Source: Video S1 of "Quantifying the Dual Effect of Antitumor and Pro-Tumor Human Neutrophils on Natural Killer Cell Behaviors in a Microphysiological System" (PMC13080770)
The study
The authors built a chip of parallel, post-separated channels. Human NK-92MI cells in collagen gel fill the central channel; neutrophil-like dHL-60 cells (N0 unpolarized, N1-like or N2-like) in collagen fill the two side channels. They ask how each subtype affects NK cell behaviour.

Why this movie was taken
To measure motility of single NK cells in a side channel. NK cells carry Vybrant DiD dye (Cy5 epifluorescence, shown white); neutrophils are unstained and not seen. Circles and coloured lines appear to be TrackMate cell detections and trajectories. 10X objective, one panel. The clock (h:min) runs from 06:00 to 24:30, but not continuously: 30 min blocks, imaged every 2 min, at 6, 12, 18 and 24 h. Scale bar probably 100 µm, as in the related figure. The neutrophil subtype in this channel and the side facing the central channel are not stated.

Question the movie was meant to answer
How do individual NK cells move within a neutrophil-containing side channel in each imaging block, and do their number, position or movement differ between blocks?

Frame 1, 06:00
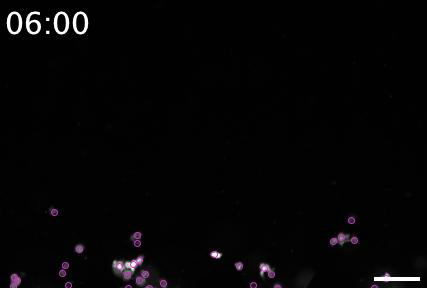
Human NK-92MI cells, an NK line that makes its own IL-2, are sharing a collagen gel with neutrophil-like dHL-60 cells. NK cells generally move through collagen in an amoeboid way: actin pushes the front forward, myosin contracts the rear, and the cell squeezes through the pores with little adhesion. Neutrophils can bias this movement with chemokines, or alter it through contact, cytokines and reactive oxygen species, and their polarization may change which signals dominate. The experiment asks how far and how persistently single NK cells travel among these neutrophils over a day.

The NK cells were loaded in the central channel, so those in this side channel by 6 h have presumably crossed between the posts. About 30 detected cells lie in a band within about 150–170 µm of one margin, if the bar is 100 µm, and the rest of the gel has almost no detectable NK cells. That gradient fits early entry from the nearby margin, probably the central-channel side, although uneven loading could look similar. Some cells are single and rounded, while others sit in tight clusters, as NK-92 cells often do in culture. DiD does not show the neutrophils, so the dark gel is not necessarily cell-free. One frame cannot show whether these cells are moving.

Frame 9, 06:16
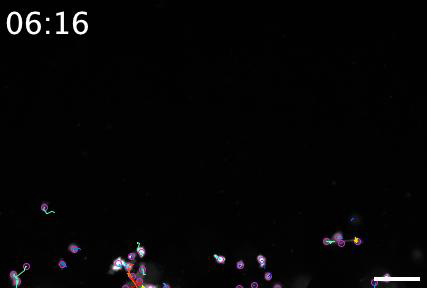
The NK cells are crawling, but slowly and without a shared direction, so this interval shows local exploration rather than a collective advance. The deepest cell follows a bent path of roughly 25 µm, about 1.5 µm/min if the bar is 100 µm, mostly parallel to the margin. Several others shift only about 10–15 µm or stay almost in place, and the gel beyond the band remains nearly free of detected NK cells.

One bright cell becomes pear-shaped and creeps back toward the margin with a narrow knob trailing. That polarity fits a uropod, the rear where myosin contraction would help pull the body through collagen pores, though DiD marks only membrane. Mixed headings argue against a strong shared chemokine cue here, but 16 minutes cannot exclude a weak bias.

Clusters loosen and rearrange; the long, straight tracks within them probably include identity swaps between crowded neighbours, so isolated cells give the safer speeds. One isolated cell fades and loses its detection, probably by leaving the focal plane.

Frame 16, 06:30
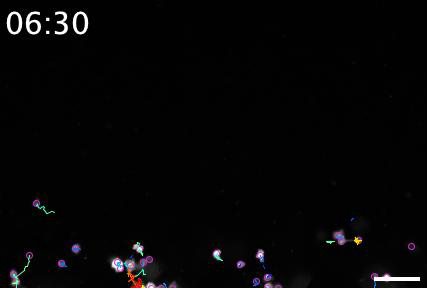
The NK cells keep crawling slowly, but some lose their polarity and choose a new front, so they explore without gaining much ground. The bright pear-shaped cell near the margin keeps its trailing knob until about 06:20, draws it in and rounds up by 06:24, then moves about 15 µm back into the gel. Losing the tail just before reversing supports reading the knob as a uropod, since it was already bright at 06:02. A bright cell beside the large cluster also turns back. Such turns probably mean that actin protrusion stops at one side and restarts at another, perhaps at a pore too tight to pass.

The deepest cell is more persistent, ending the block about 40 µm from its start. A very faint body beside the edge cluster shifts about 25 µm inward, though it is too dim to be sure it is a whole cell. Inward gains outnumber losses, but with so few cells they show at most a weak bias.

A thin strand about 30 µm long joins one small group to a tightly knotted track and barely shifts all block. It may be a retraction fibre or membrane left in the collagen, so the knot may not mark a crawling cell. The far gel still has almost no detected NK cells.

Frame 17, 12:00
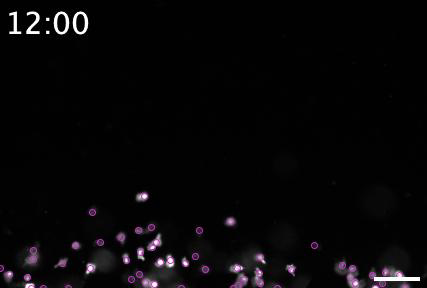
Over the unfilmed 5.5 hours the NK population in this field nearly doubles, from about 30 detected cells at 06:00 to about 50–55, while its front barely deepens, from about 185 to 200 µm if the bar is 100 µm. Continued entry from the nearby margin is the likeliest source, since NK-92 cells take somewhat under 30 h to double even in good culture (PMC12191011); a change in focus could add some detections. At about 1.5 µm/min, a cell holding a straight course could have covered almost 500 µm, so the shallow front fits cells that keep turning, though late arrival or retention near the margin would also limit it.

More NK cells now look polarized, with tapered ends or short tails. No tracks are drawn yet, so these shapes belong to the cells, and they fit amoeboid crawling with a contracting rear. Tapers point both inward and back toward the margin, giving no clear shared heading. The gap prevents matching individual cells to those at 06:30.

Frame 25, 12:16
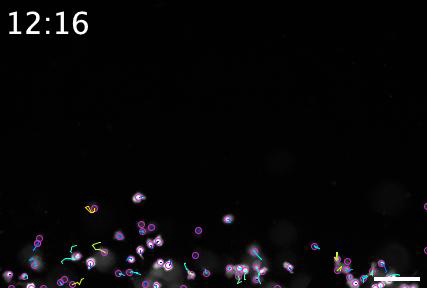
The NK cells keep crawling by short, turning runs, so they mix within the band without pushing its front deeper. One isolated cell moves about 30 µm back toward the margin, while another near the central cluster travels about 25 µm inward. These are roughly 1.5–2 µm/min if the bar is 100 µm, close to the 6 h pace. Two other cells make sharp turns or out-and-back loops that cancel much of their gain. This favours repeated front switching over a strong guiding cue.

Two neighbours approach each other, and by 12:10 their signals merge and remain so. They may have made contact, or one may have passed over the other. The deepest paired body also compacts and shifts only about 12 µm, perhaps because cell-cell adhesion holds it, or as a single stretched cell rounding up.

Several cells that looked tapered at 12:00 barely move, so I leaned too heavily on shape: a tail alone does not show effective crawling. The deeper gel stays almost free of detected NK cells.

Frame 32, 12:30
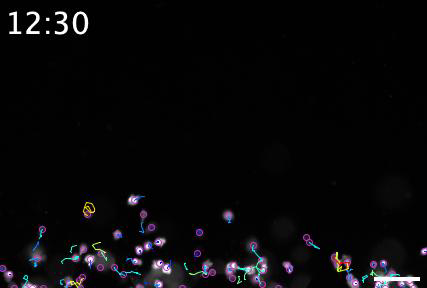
The NK cells end the block still crawling without a common heading, so the population mixes but does not invade. The clearest mover is the isolated cell that had headed toward the margin. It turns, stretches and runs about 30 µm parallel to the margin by 12:24 (3–4 µm/min if the bar is 100 µm), then slows against a dimmer neighbour. Contact may have halted it, though the encounter could be chance. The two neighbours whose signals merged at 12:10 are separate again by 12:24, so that meeting was not lasting adhesion.

A dim cell shows one full crawling step. It stretches inward into a long process around 12:20, carries a detection at each end, and by 12:30 is a single body about 35 µm deeper than at 12:00. Actin-led extension followed by rear contraction would do this.

Another cell draws a short tail into its body and is round by 12:24 without net movement. Rear contraction without a sustained front could do this, or the pores may have blocked it. The deepest cell shifts only about 12 µm, and the front stays near 185–200 µm. The tightly looping track follows a dim body that extends in several directions within about 20 µm, which fits repeated front switching, though its faintness makes the path imprecise.

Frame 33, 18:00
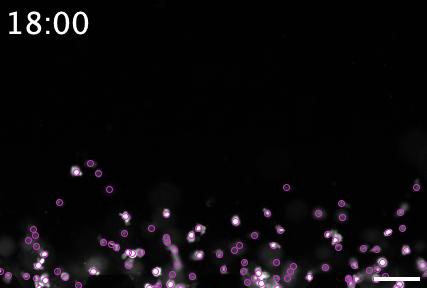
The NK population pushes deeper over these unfilmed 5.5 hours: its front moves from about 195 to 270 µm from the margin, if the bar is 100 µm, and detections rise from about 50–55 to about 90. A small group leads, while elsewhere the front reaches only about 220 µm. A net gain of 75 µm is about 0.2 µm/min, far below the 1.5–2 µm/min crawling speed, so turning cells that spread slowly, with more entering behind them, could explain it without a strong cue. My 12:30 statement that the population does not invade holds only for that half hour.

Division alone is probably too slow for this rise. Many new detections are dim, and may be cells out of focus, cells with diluted dye, or debris or neutrophils that took up NK membrane.

Some cells line up in short files, and one blurred streak spans about 80 µm. Followers may reuse paths through the collagen, but this still image cannot show it.

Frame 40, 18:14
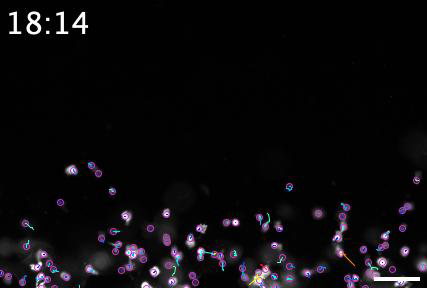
The NK cells are moving as individuals again, and the advanced front is not being driven inward now. The leading group nearly stalls, its brightest cell shifting only about 10 µm sideways, so the deeper position reflects movement during the unfilmed hours rather than a steady push.

Farther back, one tapered cell curves about 30 µm toward the margin (roughly 2 µm/min if the bar is 100 µm), while a dim neighbour goes inward past it. Opposite headings side by side argue against a dominant shared cue. The clearest inward mover covers about 40 µm, fastest at first, then slows beside a clump that is lengthening into a file. It may be following an opened collagen path or being held by cell contact.

The 80 µm streak resolves into separate bodies, so it was probably several cells in line. The long straight tracks in crowded spots still look like identity swaps.

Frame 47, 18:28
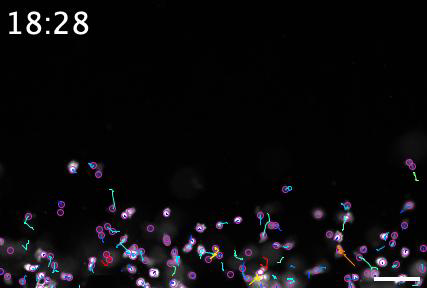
The NK cells still crawl as individuals, pausing and then bursting into motion, so the population spreads without a common heading. One isolated cell behind the leading group stays put until about 18:18, then runs almost straight toward the margin for 35–40 µm, nearly 4 µm/min if the bar is 100 µm. A sustained actin front or an easy collagen path could produce such a burst. Meanwhile a dim cell at the far side of the field goes inward about 30 µm, though its track breaks into two detections near the end. It reaches roughly the existing front depth, while the leading group stays nearly stalled.

The front member of one file advances about 20 µm, but those behind barely follow, which weakens path reuse as an explanation there. Two neighbours elsewhere separate, so their closeness was not lasting adhesion. Several bright, rounded cells remain fixed, suggesting that motility varies widely between cells. These opposite runs again argue against a dominant attractive cue, though not against a weak bias.

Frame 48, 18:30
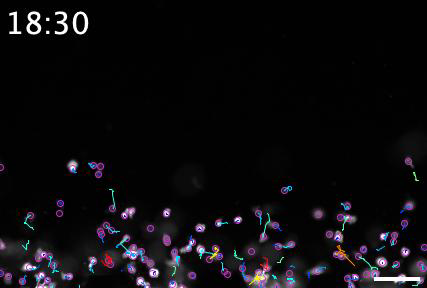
The NK cells make only small moves in these two minutes, so the 18 h block ends as it ran, with individual crawling and a front still about 270 µm from the margin if the bar is 100 µm. The leading bright cell stays put, and the cell that had sprinted toward the margin has paused, which fits run-and-stop movement.

The inward mover at the far side of the field, which I described as breaking into two detections, now carries one detection with a short dim tail trailing marginward. It is probably a single stretched cell edging inward and drawing up its rear, though a second cell leaving focus is possible. Another doubled detection also becomes one, so some of the roughly 90 detections may count a cell twice.

Elsewhere a compact bright body spreads sideways to about 30 µm and gains a second detection. Touching cells pulling apart would explain this, as would one cell elongating; two minutes cannot establish division.

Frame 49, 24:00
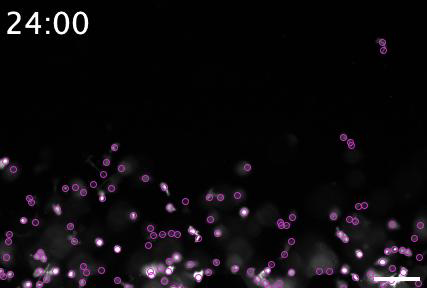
The NK population has spread a little deeper over these unfilmed 5.5 hours, with a few outliers far ahead. Most of its front now lies about 260–305 µm from the margin (about 270 at 18:30, if the bar is 100 µm), a small group reaches about 325 µm, and a dim pair sits near 530 µm. Reaching there from the old front needs only about 0.8 µm/min net, so one unusually persistent run could explain it; shed material or cells from elsewhere are alternatives. A few outliers do not indicate a general cue.

Detections rise to about 120, but many circle faint spots without a clear cell body. Several form rows, and thin dim strands run among those near the front, like the single fixed strand at 6 h but more numerous. NK cells may have left dyed membrane along their collagen paths, so detections probably overstate cell number, perhaps at 18 h too.

Some bright cells are tapered or tailed, others are round; without tracks, neither shape establishes motility.

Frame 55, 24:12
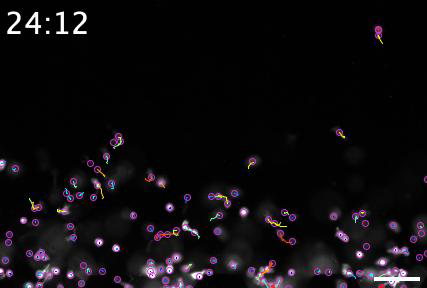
The deepest NK cells are crawling inward, so the outliers are motile cells and not just late-detected debris. The pair far ahead advances together about 25–30 µm by 24:08 (roughly 3 µm/min if the bar is 100 µm), then nearly stops. The shared path suggests one stretched cell detected twice, or two in contact. This weakens my suggestion at 24:00 of shed material.

Behind it, a tapered cell near the strands runs about 30 µm inward, the cell at the tip there gains about 20–25 µm, and two other leading cells gain roughly 10–15 µm. Three detections in one leading group also collapse to one, probably a cell drawing up its tail. Inward runs now outnumber others at the front, while bright round cells nearby stay fixed, so drift does not explain it. A weak cue is possible, but the front preferentially contains cells that have persisted inward. One cell still heads marginward and another moves sideways.

Several dim spots in rows hardly move, fitting membrane left behind; the fast tracks linking others are probably identity swaps.

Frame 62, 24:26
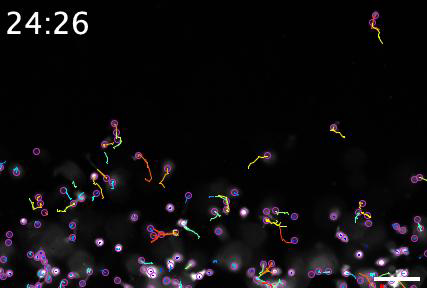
The leading NK cells keep persisting inward, so the bias seen at 24:12 holds through most of the block. The deepest pair only paused: it turns sideways by 24:16, then gains about 30 µm inward if the bar is 100 µm. Its two detections stay close together, still fitting one stretched cell or two in contact. Behind it, one dim cell runs about 50 µm inward, mostly by 24:20 (5–6 µm/min), and its neighbour gains about 30 µm. Another leading cell moves mainly sideways, while bright round cells stay fixed, so drift is unlikely.

One bright cell stretches toward the gel, then is compact about 18 µm deeper by 24:24, fitting actin-led extension followed by rear contraction. Unequal motility could still produce this front; a weak cue remains possible.

A tapered cell covers about 45 µm, but its detection switches tracks near a dim row, underestimating its run. Detections also shift along a stationary strand, suggesting residual membrane rather than crawling there.

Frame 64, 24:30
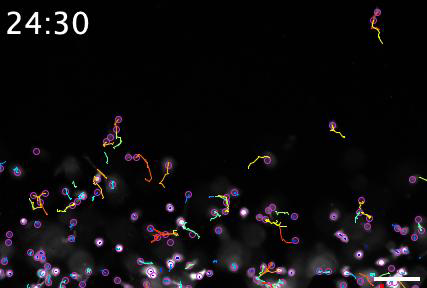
The leading NK cells lose their common inward heading in these last four minutes, so the bias at 24:12–24:26 looks like a set of persistent runs that are now turning or slowing. The dim cell that ran 50 µm inward now extends sideways, with a second detection about 18 µm away, probably a new front on one stretched cell. Another leader slips about 12 µm back toward the margin. The deepest pair and the tip of the leading group still gain about 6–8 µm. Farther over, a doubled detection becomes one, fitting a cell drawing up its rear.

Over the day, detected NK cells increase (partly inflated by residual membrane) and the main front deepens, with the leading tip now near 365 µm and the deepest pair at about 580–600 µm. Single cells creep and turn at a similar pace in every block, typically 1.1–1.4 µm/min between images. The leaders made the longest inward runs at 24 h, but across the population the share of cells gaining inward is no higher than at 6 or 12 h. A weak inward bias recurs in the pooled cells, which continued entry from one side plus unequal persistence could produce; a weak neutrophil cue remains possible but untested without a comparison channel.

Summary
NK-92MI cells enter the neutrophil-containing collagen and explore it mainly as individuals, probably by amoeboid crawling: the front extends, the rear contracts, and runs end in pauses or turns. At 06:00 about 30 detections lie near one margin, presumably the central-channel side. In every block most cells creep at about 1.1–1.4 µm/min between images (if the bar is 100 µm) or stay put, with mixed headings; single movers reach 1.5–4 µm/min. Detections reach 50–55 at 12:00, about 90 at 18:00 and 120 at 24:00, while the front deepens from under 200 to about 270 µm by 18:00, mostly during unfilmed hours. Around 18:18 one paused cell runs back toward the margin at nearly 4 µm/min, as others move inward. From 24:00 to 24:26 several leading cells run inward, one at 5–6 µm/min, before some turn or slow by 24:30. Continued entry plus unequal persistence can explain this spread; a weak attractive cue remains possible.

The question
The movie answers partly. Single NK cells crawl in short, turning runs in every block, and many barely move (06:16, 12:16, 18:14). Such stop-and-go behaviour, with some cells nearly immobile, is also seen for human NK cells in collagen without neutrophils, where the mean speed was 3.2 µm/min (PMC6650390). Number and position change: detections roughly quadruple, although residual membrane and doubled detections inflate the later counts, and the front deepens between blocks, with a tip near 365 µm and a lone pair at about 580–600 µm by 24:30. Movement does not change clearly. The typical pace is similar in all four blocks, and the share of cells gaining inward is no higher at 24 h (about one in six) than at 6 or 12 h (about one in four), although the longest inward runs are those of the 24 h leaders (24:12, 24:26). Crowded and dim cells are hard to follow, so small differences could be missed. Without a known subtype or comparison channel, no neutrophil effect can be assigned.

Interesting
First, deeper NK cells are dimmer by 24 h, a trend absent at 6 h, yet dim cells are not measurably faster than bright ones, and both include fixed cells. The farthest travellers may have lost DiD by dividing or by shedding membrane, or may lie out of focus; some dim bodies could be neutrophils that acquired NK dye. Confidence in the pattern is moderate, and in any cause low. Separately labelled neutrophils, an NK nuclear reporter and confocal stacks would distinguish these.

Second, a thin strand beside one small group is already present at 06:00 and stays fixed through 06:30, and more strands and stationary rows appear at 24 h, some near the front. They could be retraction fibres or membrane that NK cells left along collagen paths, which neutrophils or later cells might encounter. Confidence is moderate that some are not whole cells. Confocal imaging with collagen reflection and a nuclear marker would test this.

Third, a small net inward movement recurs when cells in each block are pooled, about 0.1–0.25 µm/min, close to the 0.2 µm/min by which the front deepened between 12:30 and 18:00, but it weakens when crowded cells are left out. A neutrophil cue could cause it, as could spreading from a one-sided source. Confidence in a cue is low. Compare neutrophil-free, N0, N1-like and N2-like channels with continuous imaging, then block candidate chemokine receptors.

